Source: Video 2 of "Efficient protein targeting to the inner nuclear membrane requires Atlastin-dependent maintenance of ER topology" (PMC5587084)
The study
The authors ask what newly made membrane proteins need to travel from the endoplasmic reticulum (ER) to the inner nuclear membrane in cultured human cells, including which nucleotides are required. Part of the work looks at the shape and movement of the ER itself.

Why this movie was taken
A living U2OS cell expressing GFP-KDEL, a fluorescent protein that fills the ER lumen, was microinjected into the cytoplasm with 10 mM GTPγS, a GTP analogue that cannot be hydrolysed, together with a fluorescent dextran that marks injected cells. A companion movie (Video 1) shows a cell injected with ordinary GTP. This is a single greyscale panel, and the bright signal is taken to be GFP-KDEL. It shows a 10 × 10 µm field, by the paper's methods in the peripheral ER. Spinning disk microscope, 1 frame per s for 1 min, played at 4 frames/s; the printed clock runs from 0 to 60 s. Filming began about 5 min or more after injection (the caption says "shortly (>5 min)").

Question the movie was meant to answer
How does the ER network look and behave over one minute in a cell injected with GTPγS?

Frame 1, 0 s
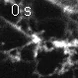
The peripheral ER of this U2OS cell is one membrane system, normally a mesh of thin tubules joined at three-way junctions, with GFP-KDEL filling its lumen. In animal cells generally, reticulons and related proteins curve the tubules, microtubules and motors draw them out, and the GTPase atlastin tethers and fuses them into junctions. Atlastin needs to hydrolyse GTP to complete and repeat its fusion cycle, while tubules retract and detach continually, so the mesh lasts only if fusion keeps pace. In frog egg extract, adding GTPγS disassembles an ER network that has already formed [PMC5021524]. GTPγS can occupy atlastin, but also Rabs, Arf/Sar1 and tubulin, so the experiment asks what happens to the network when GTP hydrolysis is broadly impaired.

At least five minutes after injection, the ER already looks coarse and uneven. Luminal GFP-KDEL is concentrated in thick patches, including a central hub from which a few thin tubules radiate, and ER-poor gaps several micrometres wide separate them, one of them crossed by a very faint strand. One short process beside the hub seems to end blindly, as an unfused or retracting tubule would, although its tip may simply leave the focal plane. A GFP-KDEL spot in the gap near the small ring has no visible link to the network and could be a detached fragment or a tubule seen end-on. Tubules and some junctions remain, so the network is not fully fragmented. This probably reflects failing fusion, but without a pre-injection view the frame cannot prove it, nor show whether the membranes still move.

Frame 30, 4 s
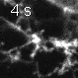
The ER membranes can still move, but over these four seconds they flex in place and the network layout does not change. The thick process below the central hub bends, and its tip swings sideways by roughly 0.4 µm while its base stays attached. It now looks offset from the faint tubule it seemed to run into, though the link was too dim to say that a connection broke. A free or loosely held end could be carried by cytoplasmic agitation or tugged by motors. Kinesin and dynein run on ATP, so GTPγS should not stop them directly.

The hub, the long tubules and the ER-poor gaps hold their positions, and I see no tubule clearly extending across a gap to form a new junction. The short process above the hub keeps its blind-looking end, which strengthens that reading slightly. This fits impaired fusion with mobility retained, but four seconds is too short to establish that remodelling has slowed.

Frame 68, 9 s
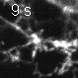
The ER is still flexing without changing its layout, and its most mobile part moves largely reversibly. The thick process below the hub swings a further 0.3 µm outward by 5 s, making about 0.65 µm in all, then returns about 0.4 µm within two seconds and holds nearly upright. Its tip again points toward the faint tubule below, so the earlier offset probably reflected bending rather than a lost connection, though I still see no convincing junction there. An out-and-back swing resembles a tethered membrane pushed by cytoplasmic agitation more than sustained growth along a microtubule, although brief motor pulls could do the same.

As the process straightens, GFP-KDEL becomes concentrated in its outer part while the neck dims. The neck may have narrowed or tilted out of focus. Within the dense patch beside the hub, strands rearrange and a narrow gap becomes clearer, so local membrane shape is not frozen.

The thin side branch stays joined to the upper tubule, and the short process above the hub remains unfused at its tip. Existing connections therefore persist while I see no new ones form, which fits impaired fusion but does not prove it.

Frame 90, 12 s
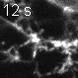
The ER keeps its layout but continues to reshape locally, and the clearest change is in how a tubule holds its lumen. On the upper tubule, a compact GFP-KDEL swelling persists through 11 s, then by 12 s becomes a dimmer, longer thickening beside the side-branch junction. Luminal contents probably spread along the tubule as the bulge relaxed, which would need membrane flexibility and an open lumen but no fusion. A slight tilt out of focus, or a second strand lying alongside, could look similar.

Near the lower left, the small ring of tubules becomes more angular and GFP-KDEL collects at one corner. Its link to the hub tubule fades at 12 s, too dimly to call a break. Beside the hub, strands shift into a clearer arch, but I cannot tell whether they have fused.

The side branch stays attached, the thick process only drifts slightly, and the short process still ends blindly. The ER therefore remains deformable, while lasting rewiring is still not evident, consistent with impaired fusion.

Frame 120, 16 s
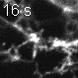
The ER is still rearranging its lumen and nearby strands without rewiring the mesh. On the upper tubule, GFP-KDEL gathers into a compact swelling by 14 s, spreads along the tubule at 15 s, and shows two foci by 16 s, one at the side-branch junction. The earlier relaxation was therefore one phase of a back-and-forth fluctuation. Luminal flow through a flexible tubule probably explains it, though small focal shifts could contribute.

Between the hub and the dense patch, the upper strand becomes faint and patchy while the strands below break into short stubs around 14 s, then look more continuous again. Thinning or a lost contact is possible, but neither is clear.

The hub tubule again appears to reach the small ring, which argues against a break at 12 s. The thick process barely moves; its tip lies beside the end of a thin tubule from that ring, perhaps tethered. I see no clear new junction, still consistent with impaired fusion.

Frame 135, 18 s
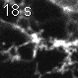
The ER now shifts a whole stretch of tubule while keeping the mesh layout. On the upper tubule, the two GFP-KDEL foci move about 0.35 µm toward the hub with their spacing unchanged, and the foot of the side branch slides a similar distance. Membrane and contents therefore probably moved together, so luminal flow need not explain all of the earlier fluctuation. The hub moves less and the thick process's base and tip hardly move sideways, which argues against stage drift. Slight tension, a motor pull or cytoplasmic agitation could drag the tubule, and none needs fusion.

The side branch steepens and dims at its foot by 18 s, so its attachment is less certain but not clearly lost. Between the hub and the dense patch, the strands look continuous from 17 s, so the earlier stubs were probably not lasting breaks; overlap could mimic this. The short process still ends blindly, and I see no tubule crossing an ER-poor gap.

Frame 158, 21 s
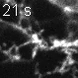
The ER keeps sliding its upper tubule toward the hub, and this brings membranes close enough to make a new local contact, the best candidate so far for a change in connectivity. The foot of the side branch moves about another quarter micrometre toward the hub and again reaches the tubule clearly by 21 s, so its dim foot at 18 s was probably not a detachment. The two GFP-KDEL foci blend into one thickening by 19 s. By 20 s a short spur projects from the tubule toward the small ER element above the hub, and by 21 s signal bridges the roughly half-micrometre gap. Tension or a motor pull probably drew the tubule alongside the element. They could have fused if some atlastin still works, but docking without fusion, or overlap below the microscope's resolution, would look the same; a lasting bridge would be stronger evidence.

Beside the hub, strands curl into a small loop, while the thick process tilts slightly. The short process still ends blindly and the large ER-poor gaps remain open. Rewiring, if any, is therefore confined to membranes already close together, so impaired fusion remains plausible but complete block is less certain.

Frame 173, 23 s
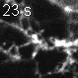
The ER keeps its possible new contact as the upper tubule finishes its slide, and nearby strands resolve into a finer mesh beside the hub. The two GFP-KDEL foci separate again at about their earlier 0.65 µm spacing, and if they are the same pair they now lie nearly 0.9 µm closer to the hub than at 16 s, with the foot of the side branch carried over 0.6 µm. So a stretch of tubule, its contents and a junction have moved together, which needs tension or a motor but no fusion. Signal still bridges the tubule and the small ER element at 22 and 23 s, so this was more than a one-frame touch. Two seconds of persistence makes tethering or fusion more likely, but cannot separate them or exclude stacked membranes.

A thin strand also links that element to the base of the short process, continuing past the hub toward the strands near the dense patch. An existing tubule may have straightened or come into focus rather than newly grown. The small loop beside the hub closes by 22 s, so it was transient. From 22 s the base of the thick process runs into the strands beside the hub rather than straight up to the hub itself, probably by sliding along membranes already joined, while its lumen signal concentrates near the tip. The short process still ends blindly and the large gaps stay open, so long-range rebuilding is still not evident.

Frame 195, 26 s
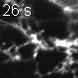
The ER thins its possible new contact while its larger framework holds. Signal bridges the upper tubule and the small ER element clearly through 25 s, but by 26 s the bridge is fainter and the tubule's focus there has spread out. A reversible tether, overlapping membranes or a narrow neck that is losing luminal signal would all look like this.

Beyond the small ring, a bright patch that appeared at the edge of the field at 22 s has gone by 24 s, but the tubule joining the ring to that edge stays and brightens next to the ring, so this was something passing through focus rather than a broken link. The ring's upper corner is dim, no dimmer than in the opening seconds. Beside the hub, the strand toward the dense patch fades short of it by 26 s. This may be a detachment that fusion is not replacing, but thinning or tilt out of focus could mimic it.

The short process stays joined to the hub while its tip stays blind. A faint arching strand nearby was already hinted at, so new growth is not shown. The large gaps remain open.

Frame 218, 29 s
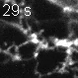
The ER strengthens the contact that had thinned by 26 s, so the link looks like a fluctuating one rather than part of a mesh steadily coming apart. GFP-KDEL gathers into a focus on the upper tubule at 27 s, and a curved bridge again joins it to the small ER element above the hub. The bridge is at its brightest at 29 s, while the element's lower end also reaches toward the hub. Repeated strengthening fits tethering or close apposition, but a narrow fused neck whose lumen fills and empties would look alike.

The small ring stays closed. Beside the hub, the parallel strands draw together into a compact cluster, and the short process keeps a dim stalk to the hub while its tip stays blind. The thick process's tip approaches the arching tubule from the ring and the one below, suggesting a tethered or junctional end, although a dim link there has been present since the start. A small dim GFP-KDEL spot moves in the gap below the ring from 29 s without any visible tubule, as an ER fragment or vesicle would, though its identity is unknown. The large gaps remain open: short-range mobility persists without visible long-range rebuilding, consistent with impaired fusion but not proof of it.

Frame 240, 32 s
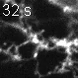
The ER keeps fluctuating around the same framework, with changes confined mostly to membranes already close together. The hub's upper GFP-KDEL lobe pinches into a small separate focus at 30 s, then spreads toward the upper tubule and dims by 32 s, probably as luminal contents shift or the membrane tilts. The short process stays linked to the hub by its thin stalk and its tip remains blind. The small element's bridge to the upper tubule persists through 31 s and weakens at 32 s.

The side branch's foot slides slightly toward the hub while staying attached, and the strand toward the dense patch now reaches it. GFP-KDEL gathers near the thick process's tip as its neck dims. The arching tubule to that tip straightens and persists, which suits a tether or junction there.

The very faint strand across the upper ER-poor gap dims slightly at 32 s without changing position, as it has done before, so it is probably an existing tubule near the focal limit and shows neither growth nor breakage. Little long-range rewiring remains consistent with impaired fusion.

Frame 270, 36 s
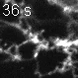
The ER keeps making and loosening short-range contacts while its framework stays put. At 33 s a curved bridge again joins the upper tubule's GFP-KDEL focus to the small ER element above the hub, but by 35 s they are less clearly joined, and by 36 s the element reaches toward the hub instead. This alternation suits tethering or close apposition, though the bridge thins rather than vanishes. Atlastin itself may not be the tether, because with purified yeast atlastin GTPγS does not support tethering [PMC5562884]. The hub's upper lobe condenses into a separate focus again from 34 s, so luminal contents or membrane are still shifting locally.

At the edge of the field beyond the small ring, a bright ER element appears at 32–33 s and stays, in line with the tubule that leaves the ring; it has moved in from outside rather than grown here.

A faint strand from the small element toward the side branch becomes clearer from 34 s, outlining a small mesh; it may have been present earlier but out of focus. Below the dense patch, the thick arm resolves into looping strands, while the lower strand toward the hub looks interrupted at 36 s, a possible detachment. The thick process's neck brightens, so its earlier dimming was not lasting closure. The short process still ends blindly and the large gaps stay open, so visible remodelling remains local.

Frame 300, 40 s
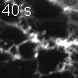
The ER again reuses existing contacts. The small ER element above the hub rounds up at 37 s as its reach toward the hub weakens, and by 40 s it joins the upper tubule's GFP-KDEL focus in a V. Such partner-switching still suits tethering or close apposition, though a narrow lasting neck is not excluded. A thin strand behind the element persists, so it is probably a tethered part of the network.

The thick process's neck dims again while its tip stays compact, and the tubule below now runs a little more clearly to that tip. With the arching tubule also attached, this looks like a junction rather than a free end. The lower strand beside the hub looks continuous again, so its 36 s gap was not a lasting detachment.

By 40 s the short process becomes a rounded spot with almost no visible stalk and sits about a quarter micrometre from its earlier place, through retraction, detachment or tilt out of focus. The bright ER element beyond the small ring stays at the field edge. The faint strand across the upper gap keeps its place. Long-range rebuilding remains unseen.

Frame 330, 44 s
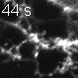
The ER thins the same local contact again and still gains no lasting new link. The small element above the hub stays joined to the upper tubule's focus in a V through 41 s. The connection then curves and thins, and by 44 s the element stands upright, pointing toward the hub, with the bridge at one of its dimmest points. Some signal still lies between them, so a release is likely but not certain. Its thin strand behind persists throughout, so it probably pivots on that tether.

The short process shows a stalk again from about 42 s and a hooked shape by 44 s, so the lone spot at 40 s was most likely tilt or defocus rather than detachment or full retraction. Beside the hub, the small loop collapses into one thick strand, and loops in the arm below the dense patch also crowd together, which needs only flexible, closely packed membranes. Beyond the small ring, the bright ER element that came into view earlier creeps inward along the existing tubule.

The thick process's tip tilts and its neck dims, while its faint links to the tubules below hold, so the case for a junction there is unchanged. The faint strand across the upper gap stays in place and is probably an existing tubule near the focal limit.

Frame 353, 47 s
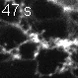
The ER restores the same local contact and changes how strands meet at the small ring, while its wider framework stays put. GFP-KDEL condenses into a focus on the upper tubule at 45 s, the small element's lower end leans toward it at 46 s, and by 47 s they again form a V. The thinning at 44–45 s was therefore one more phase of a reversible contact, through tethering or through a narrow neck that stays below detection. A short spur farther along that tubule reaches nothing.

At the ring, the hub tubule met the right-hand side at 45 s. From 46 s it runs in line with the left-hand strand, with the right side hanging beneath, and the ring becomes lower. A junction may have slid, or strands that were already touching may have straightened; new fusion is possible but not required. The bright ER element beyond the ring continues to move toward it.

The thick process's tip keeps its faint connection to the tubules below. The short process straightens but still ends blindly, and I see no new tubule spanning the large gaps.

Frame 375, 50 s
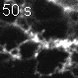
The ER slides a junction back along a tubule, and packs membrane into the space between the hub and the dense patch. The side branch's foot shifts about half a micrometre along the upper tubule, away from the hub, mostly between 48 and 50 s, which returns it to about where it stood before the slide of 16–22 s. The GFP-KDEL focus farther along the tubule stays put, so this time the junction moved along the tubule rather than with it. By 50 s the branch meets the tubule in a sharper Y. In ER generally, membrane tension slides junctions without new fusion [PMC11494354], and a motor pull could do the same.

Between the strands beside the hub and the dense patch, the narrow dark space that had stayed open fills with GFP-KDEL by 50 s, so the two now look continuous. Crowded or overlapping tubules would explain this without fusion, though some may have joined.

The V contact with the small element holds through 50 s, longer than some earlier phases, so a narrow fused neck remains possible. At the small ring, the hub tubule meets the right side at 48 s, aligns with the left strand at 49 s, then meets a rounder ring at 50 s; the earlier switch was therefore reversible. The short process stays blind-ended and the large gaps open.

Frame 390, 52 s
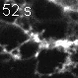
The ER thins one local contact while a different link beside the hub becomes visible. The small element above the hub swings upright by 51 s, and its bridge to the upper tubule's GFP-KDEL focus dims by about a fifth by 52 s without falling to background. A partial release and a narrowed but persisting neck both fit, so the long V phase neither proves nor rules out fusion.

Between that focus and the hub, the upper tubule looks like paired strands at 51 s. By 52 s a thin strand runs directly to the end of the hub tubule, and the two meet at an angle beside the hub. This could be a new junction, but a strand already lying there may simply have straightened or separated from its neighbours, which needs no fusion.

The hub tubule itself straightens into line with the small ring's left strand again, perhaps under tension. The space between the hub and the dense patch stays filled, and the side branch keeps its sharper Y, so its slid junction has held. The short process still ends blindly, and no tubule newly spans the large gaps.

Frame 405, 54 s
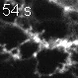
The ER strengthens the same short-range contact again and blurs the one that appeared beside the hub. By 53 s the small element's lower end leans back onto the upper tubule's GFP-KDEL focus, and the V persists at 54 s, so the dimming at 52 s lasted only a second or so, as expected of a fluctuating tether or of a neck whose luminal signal varies. Meanwhile the thin direct strand toward the hub tubule blurs into a broader band, and that tubule's end now looks weakly linked to it. The contact at 52 s was therefore probably realigned strands rather than a lasting new junction.

At the ring, the hub tubule bends off the left strand toward the right side by 53 s, and the ring rounds up, perhaps as tension relaxes. The dense patch's near edge opens into oblique strands by 54 s, showing that it contains packed, movable membranes. The thick process's tip rounds and shifts slightly toward the ring. The short process stays blind-ended, and no new tubule crosses the large gaps.

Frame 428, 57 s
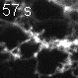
The ER runs its short-range contact through another mild cycle and again straightens its junction at the small ring, still without visible long-range growth. At 55 s the small element stands more upright and its bridge to the upper tubule's GFP-KDEL focus thins, though signal still joins them. It leans back at 56 s, and by 57 s a bright V joins the two. Such quick thinning and refilling fits a fluctuating tether, close apposition or a narrow fused neck equally well.

At the ring, the hub tubule and left strand pull into one nearly straight line by 57 s, leaving the right side hanging loosely beneath. This arrangement has appeared before, so shifting tension on existing links is enough to explain it.

The thick process's neck almost disappears at 55 s, leaving the tip as a bright spot, and has partly refilled by 57 s, consistent with reversible narrowing or tilt. The dense patch's oblique strands merge into a granular mesh, and the faint strand across the upper gap keeps its place, probably an existing tubule near the focal limit. The short process remains blind-ended.

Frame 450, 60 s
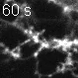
The ER ends the minute much as it began, with flexible membranes shifting around a largely unchanged framework. The small element leans down onto the upper tubule from 58 s and still meets it at 60 s, above two compact GFP-KDEL foci, one on the tubule and one that seems to come from the hub's upper lobe. The tubule broadens and fades behind them, probably by tilting out of focus. From 58 s the hub tubule no longer runs straight into the base of the hub; only a dimmer link remains by way of the strand above it, so one hub connection may have detached or shifted sideways.

The thick process straightens by 59 s and its neck refills, so that lumen was not permanently sealed. The small ring closes again where the hub tubule meets it, and the dense patch opens into two strands facing the hub.

The short process remains blind-ended, and over the whole minute I saw no tubule clearly grow across a large gap and fuse. In the companion GTP-injected cell the ER is a fine polygonal mesh that is largely rearranged in the same minute: its image at 60 s correlates with that at 0 s at about 0.3, against nearly 0.8 here. Motion therefore persists while lasting rewiring is scarce, as expected if GTPγS impairs atlastin-dependent fusion. Other GTPases could contribute, and this is one cell of each kind.

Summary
The peripheral ER depends on a balance: motors, tension and agitation move its tubules, while GTP-driven atlastin fusion builds junctions to replace those lost. GTPγS should impair that fusion without directly stopping ATP-driven motion. At 0 s, GFP-KDEL already fills a coarse network: a hub, a dense patch, a few thin tubules and wide ER-poor gaps. Over the minute most of this framework persists while its parts move. The thick process swings out by about 0.65 µm and partly back at 3–7 s, and from 22 s its base joins the strands beside the hub. The upper tubule slides nearly 0.9 µm toward the hub at 16–22 s, carrying the side branch's foot, which slides back about half a micrometre at 48–50 s. That slide brings the tubule against a small element above the hub, and from 21 s the two stay near each other with a bridge that thins (26, 35, 44–45 s) and thickens (29, 40, 50, 57 s). The dark space between the hub's strands and the dense patch fills by about 50 s, and a bright ER element creeps in beside the small ring from 32 s. I saw no tubule clearly cross a large gap and make a lasting junction.

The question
The ER looks coarse, patchy and sparsely connected, and it moves locally without rebuilding its wider network. The same hub, large gaps and blind-ended process recur at 0, 18, 32, 47 and 60 s. The paper's other movies give the comparison. The GTP-injected cell has a fine mesh with about 40 polygons in a similar field, against about 9 openings here, and its image at 60 s correlates with that at 0 s at about 0.3, against nearly 0.8 here. A cell expressing dominant-negative atlastin (cytATL2) looks similarly sparse and stable (0.7), and cells with RFP or the mutant cytATL2 (R244Q) remodel freely (0.4 and 0.1). That likeness makes blocked atlastin fusion the leading explanation, in line with frog egg extract, where GTPγS disassembles the ER network [PMC5021524]. It is not proof: there is one cell of each kind and no pre-injection view, and Rabs, Arf/Sar1 or altered microtubules could contribute. The ER is neither frozen nor fully fragmented, although an isolated GFP-KDEL spot near the ring and small dim spots moving in the lower gap could be fragments.

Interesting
The bridge between the small element and the upper tubule waxes and wanes but rarely looks broken. A fluctuating tether or a narrow neck would both do this. With purified yeast atlastin, GTPγS does not support even tethering [PMC5562884], so if this is a tether it may be another protein, or some atlastin may still hold GTP. Moderate confidence in the fluctuation, low in the cause. Photobleaching the element would test whether its lumen is shared.

The short process keeps its blind tip within about 0.4 µm all minute, although its stalk fades at 40 s and returns. Something may anchor the tip, such as a microtubule or another organelle, while fusion fails. Moderate confidence; an out-of-focus continuation is possible. Image tubulin and mitochondria in fast z-stacks.

The dense patch repeatedly opens into strands, clearly by 54–60 s, so at least part may be packed tubules rather than a flat sheet, as super-resolution microscopy has found for some apparent ER sheets [PMC6314542]. Moderate confidence for tubules, low for whether they are docked or fused. Electron tomography would show membrane continuity.

